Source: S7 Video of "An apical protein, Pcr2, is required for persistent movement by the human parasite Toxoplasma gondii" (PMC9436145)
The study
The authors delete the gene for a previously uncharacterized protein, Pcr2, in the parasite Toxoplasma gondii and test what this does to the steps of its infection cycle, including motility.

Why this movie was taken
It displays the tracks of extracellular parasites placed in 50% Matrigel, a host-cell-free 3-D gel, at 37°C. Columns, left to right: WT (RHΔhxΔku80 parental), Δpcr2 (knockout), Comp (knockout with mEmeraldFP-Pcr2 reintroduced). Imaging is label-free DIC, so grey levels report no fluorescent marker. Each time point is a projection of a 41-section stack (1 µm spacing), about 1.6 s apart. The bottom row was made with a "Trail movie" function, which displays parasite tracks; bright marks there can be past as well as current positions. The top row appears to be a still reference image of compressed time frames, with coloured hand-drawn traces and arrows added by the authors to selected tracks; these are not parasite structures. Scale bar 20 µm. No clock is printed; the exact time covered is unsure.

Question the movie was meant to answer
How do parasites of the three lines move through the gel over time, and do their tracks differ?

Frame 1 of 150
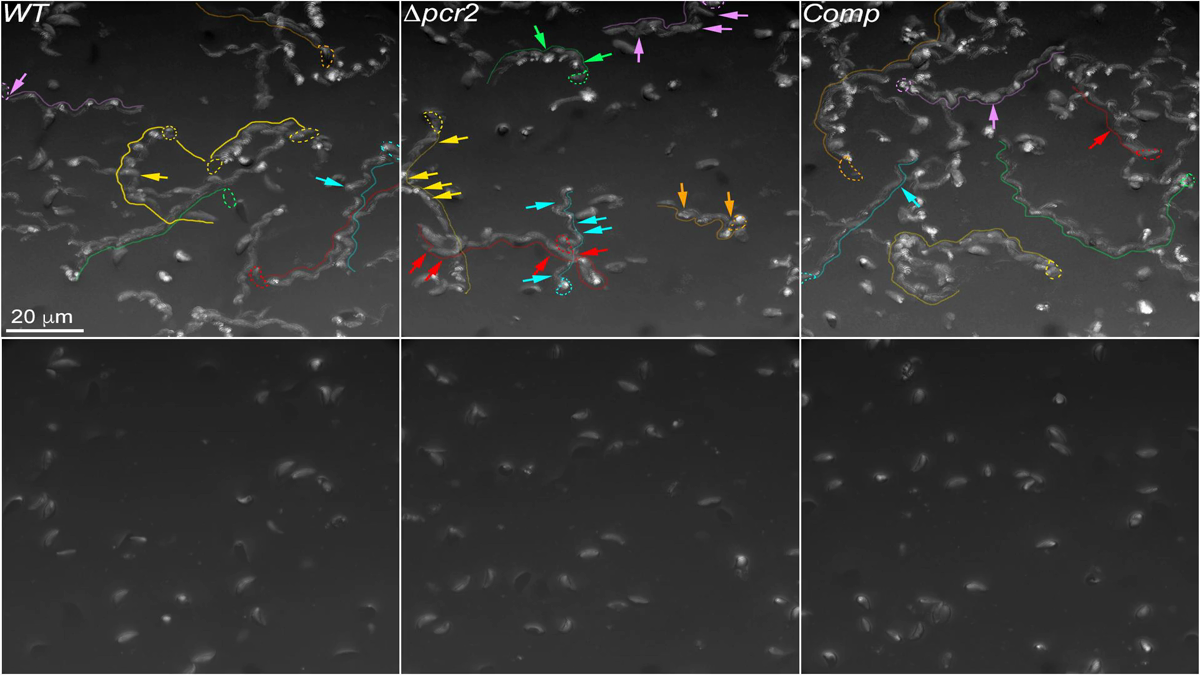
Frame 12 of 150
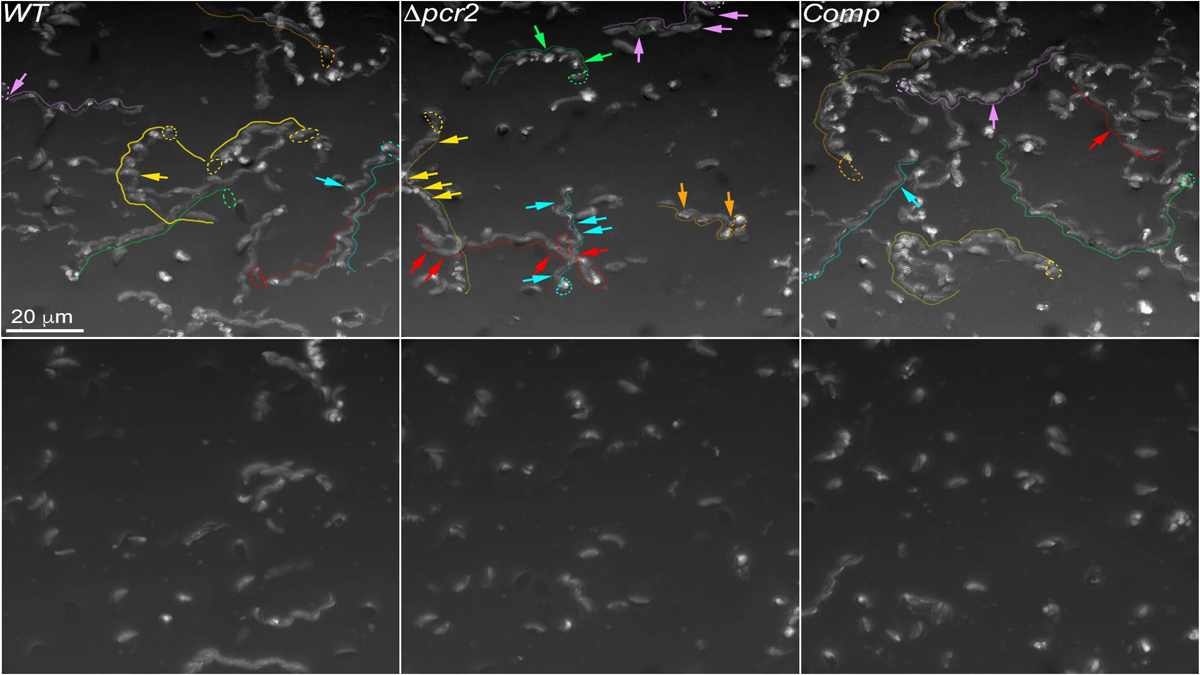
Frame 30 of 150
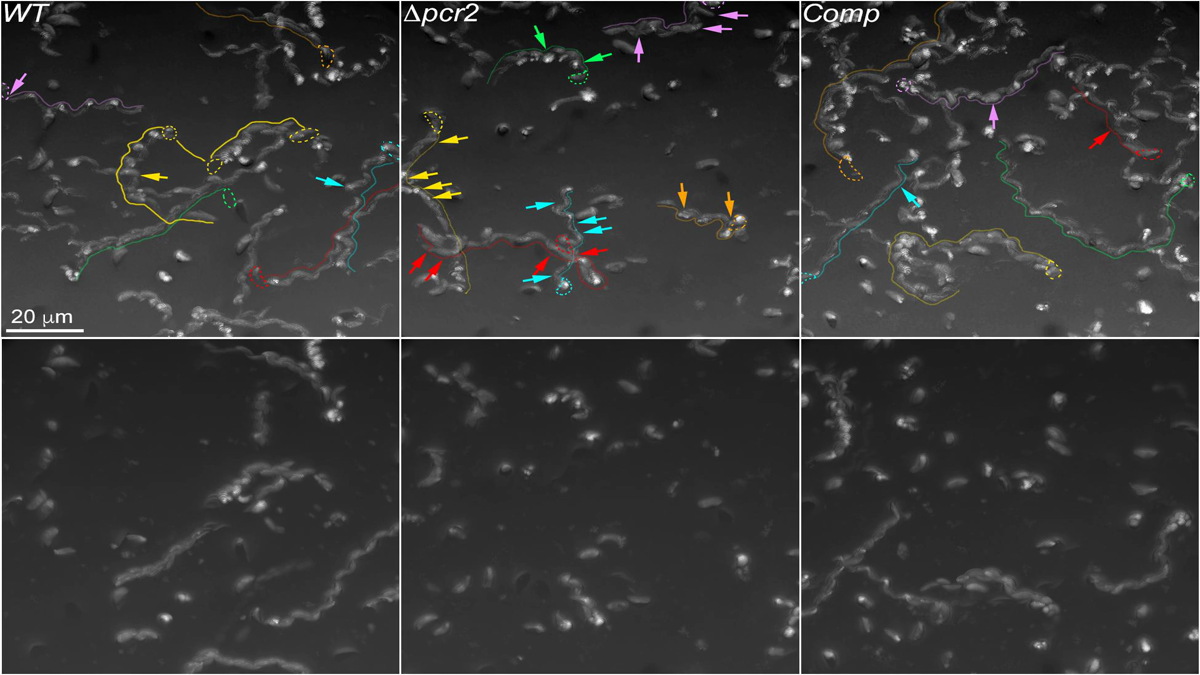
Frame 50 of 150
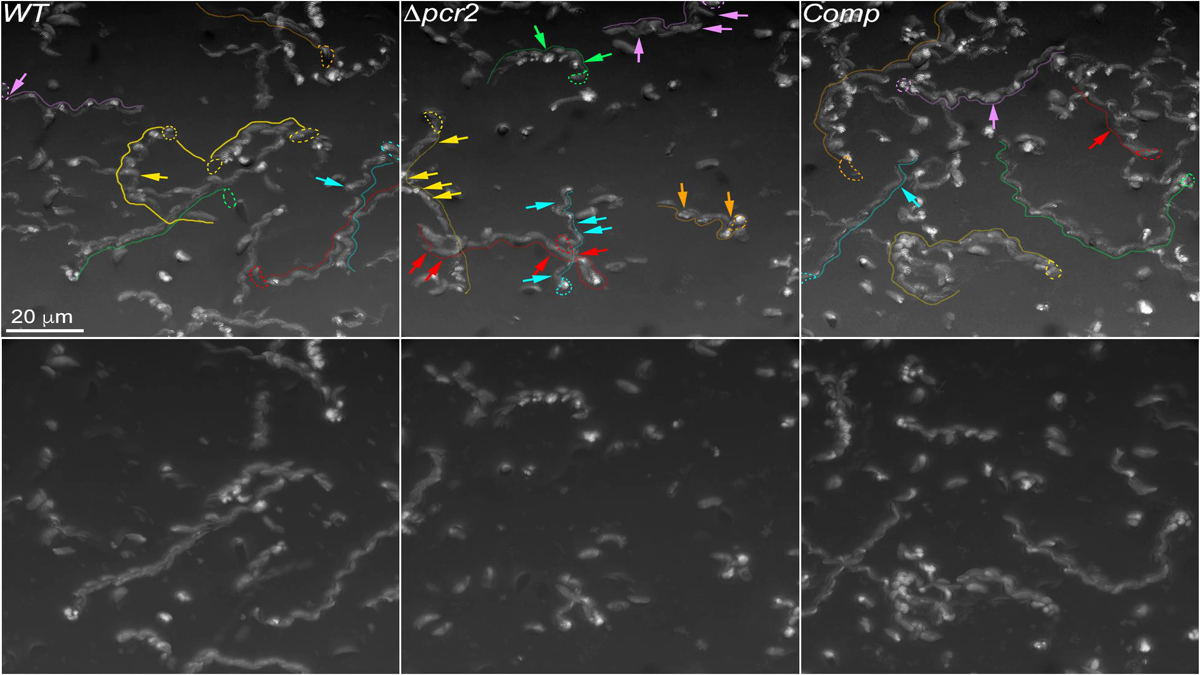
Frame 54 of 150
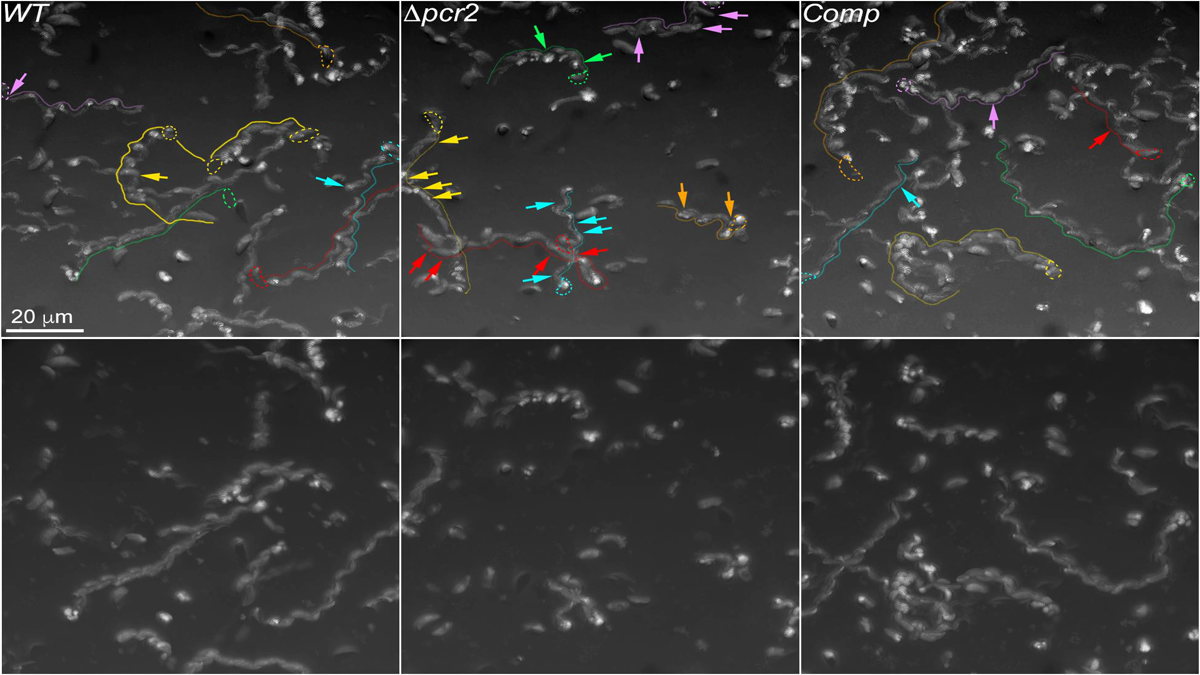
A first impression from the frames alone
A lobed rosette forms in place before the longest bowed Comp run. Seen: by frames 9-13 the Comp parasite near the right edge has left a compact clump of several rounded spots with little net displacement. From frame 17 one smooth wavy trail leaves this clump and becomes the long bowed run. Another Comp parasite in the upper left builds a similar four-lobed mark by about frames 37-49. Inference: a cell attached at one end may rotate or wobble before its force becomes linear thrust, a possible launch phase that the notes do not describe. Known: tachyzoites can twirl upright on flat substrates. The main alternative is corkscrew travel along the optical axis, which a z-projection would collapse into a ring of spots; that would be hidden gliding, not a pre-launch state. Either reading matters, because both would make an active cell look parked.

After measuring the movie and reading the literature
Parked-looking parasite was gliding in from another depth
A clump of bright spots that looked like one parasite spinning in place before taking off is best explained as a parasite already corkscrewing roughly along the microscope's line of sight as it came into focus, so the flattened movie hides part of its travel.

The test that would settle this, following the cell in z through the unprojected stacks, cannot be run on the published movies. What follows rests on focus, shape and projected position.

Toxoplasma tachyzoites advance through gel by corkscrewing. The first reader saw one Comp parasite leave a rosette and then a long trail, and proposed a spin-in-place phase before thrust.

The rosette is real in the trail display, but that display keeps old bright pixels. S6 shows the same field without trails: one cell makes all the spots, and it is not in focus at the start. It appears as a faint shifting blur and sharpens over frames 5-7, contrast rising from 4 to about 100, while both measured neighbours stay sharp. It was already moving before the rosette began.

While the clump forms the profile is round, as for a cell seen end-on. It moves at about 1.05 um/s in projection but doubles back: 10.3 um of path for 2.3 um net in frames 5-11. In frames 13-18 path and net nearly agree, 12.7 and 12.0 um. It entered as a bright blur and left as a dark one, which suggests, but does not prove, that it crossed the stack.

I then classified all 15 automatic clusters. In 5 the cell newly appears (4 with a preceding blur, 1 without), in 7 it was already gliding, in 1 it turned in place and then stopped, and 2 cannot be decided. None of the 13 decidable clusters shows a parked, in-focus cell that then launches. The second example offered mixes an immobile refractile cluster with a passing cell.

Some results go against a tidy story. Most clusters are not arrivals. Profile length barely separates the clump from later run segments. The same cell holds still at frames 55-59, so a hold of a few frames within the clump is possible. Two cells elsewhere appear to turn in place during pauses.

The source paper reports helical paths and draws this very run in Fig 7D, with a dashed outline on the clump and no pause arrow; it does not discuss the clump. Corkscrew motion in Matrigel, with pauses and fluctuating torsion, was measured in true 3-D in PMC3906025.

Conclusion: for this one cell, axial gliding hidden by projection is about 85% likely; a launch phase is not supported. Cause and z advance are inferred. These counts come from one field per line and say nothing about Pcr2.

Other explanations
1. Anchored twirl or wobble before thrust (first reader): about 8% for the main example, mainly as a brief tether of a few frames after arrival. For: low net displacement, round profile. Against: already moving while out of focus; centroid keeps moving; 0 of 13 decidable clusters show a parked in-focus cell that then launches.
2. Turning in place during a pause, not a launch. Real candidate elsewhere: the Comp cell at frames 134-150 turns within a few um and then lies flat and stops; a knockout cell just below the green-trace cell changes from flat to end-on over frames 1-64 with little displacement and no run. Not the main example.
3. Several cells overlapping: excluded for the main example; partly true of the second example.
4. Display or stage artefact: the trail function keeps old spots, but they are real positions; a focus or stage jump is excluded by sharp, stationary neighbours.

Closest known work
PMC3906025 (opened) is the nearest: tachyzoites in Matrigel move in irregular left-handed corkscrews at mean 0.58 and maximum 2.01 um/s, with temporary pauses of low velocity and rapidly fluctuating curvature and torsion; it suggests that 2-D twirling is a corkscrew tethered at the posterior end. Same: organism, gel, helix, speeds of the same order. Differs: nuclei tracked in true 3-D; no clumps in a projection. Left as new: only that such a helix can look like a parked rosette in this display.
PMC9839348 (opened): helical advance through a fixed attachment ring; constrictions last 1.6-56.2 s (mean 6.8 s), the longer ones because of stalls. Differs: attachment ring, not pre-launch rotation.
PMC11631758 (opened): twirling upright on the posterior end on 2-D substrates, corkscrew in 3-D. Differs: 2-D modes and model.
PMC11934331 (opened): 3-D assay with 41 z-slices and displacement thresholds. Differs: fluorescence tracking of two stages.
PMC9436145 is the source. Searches for a launch or attached-waving phase gave no matching title.

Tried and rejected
A first tracker was contaminated by an unrelated dark blur. The second was captured by a stationary cell at frames 19-22 (the cell itself goes on) and by debris near frames 30-37, so only clean segments are quoted. Frames 55-59, first taken for a tracking failure, are a true hold. Cluster counts by line (4, 1, 10) were rejected as evidence about Pcr2: one field per line, threshold dependent, not normalised for moving cells. The detector missed one visible clump (the yellow-trace cell), so it undercounts. Classification of the 15 was by eye, by one reader, not blind to line. S7 is vertically compressed about 1.2-fold relative to S6 (337 versus 406 rows), so distances were taken from S6. Helix period not measured: about 2-frame alternation at 1.6 s per frame is near aliasing. z speed is not recoverable.

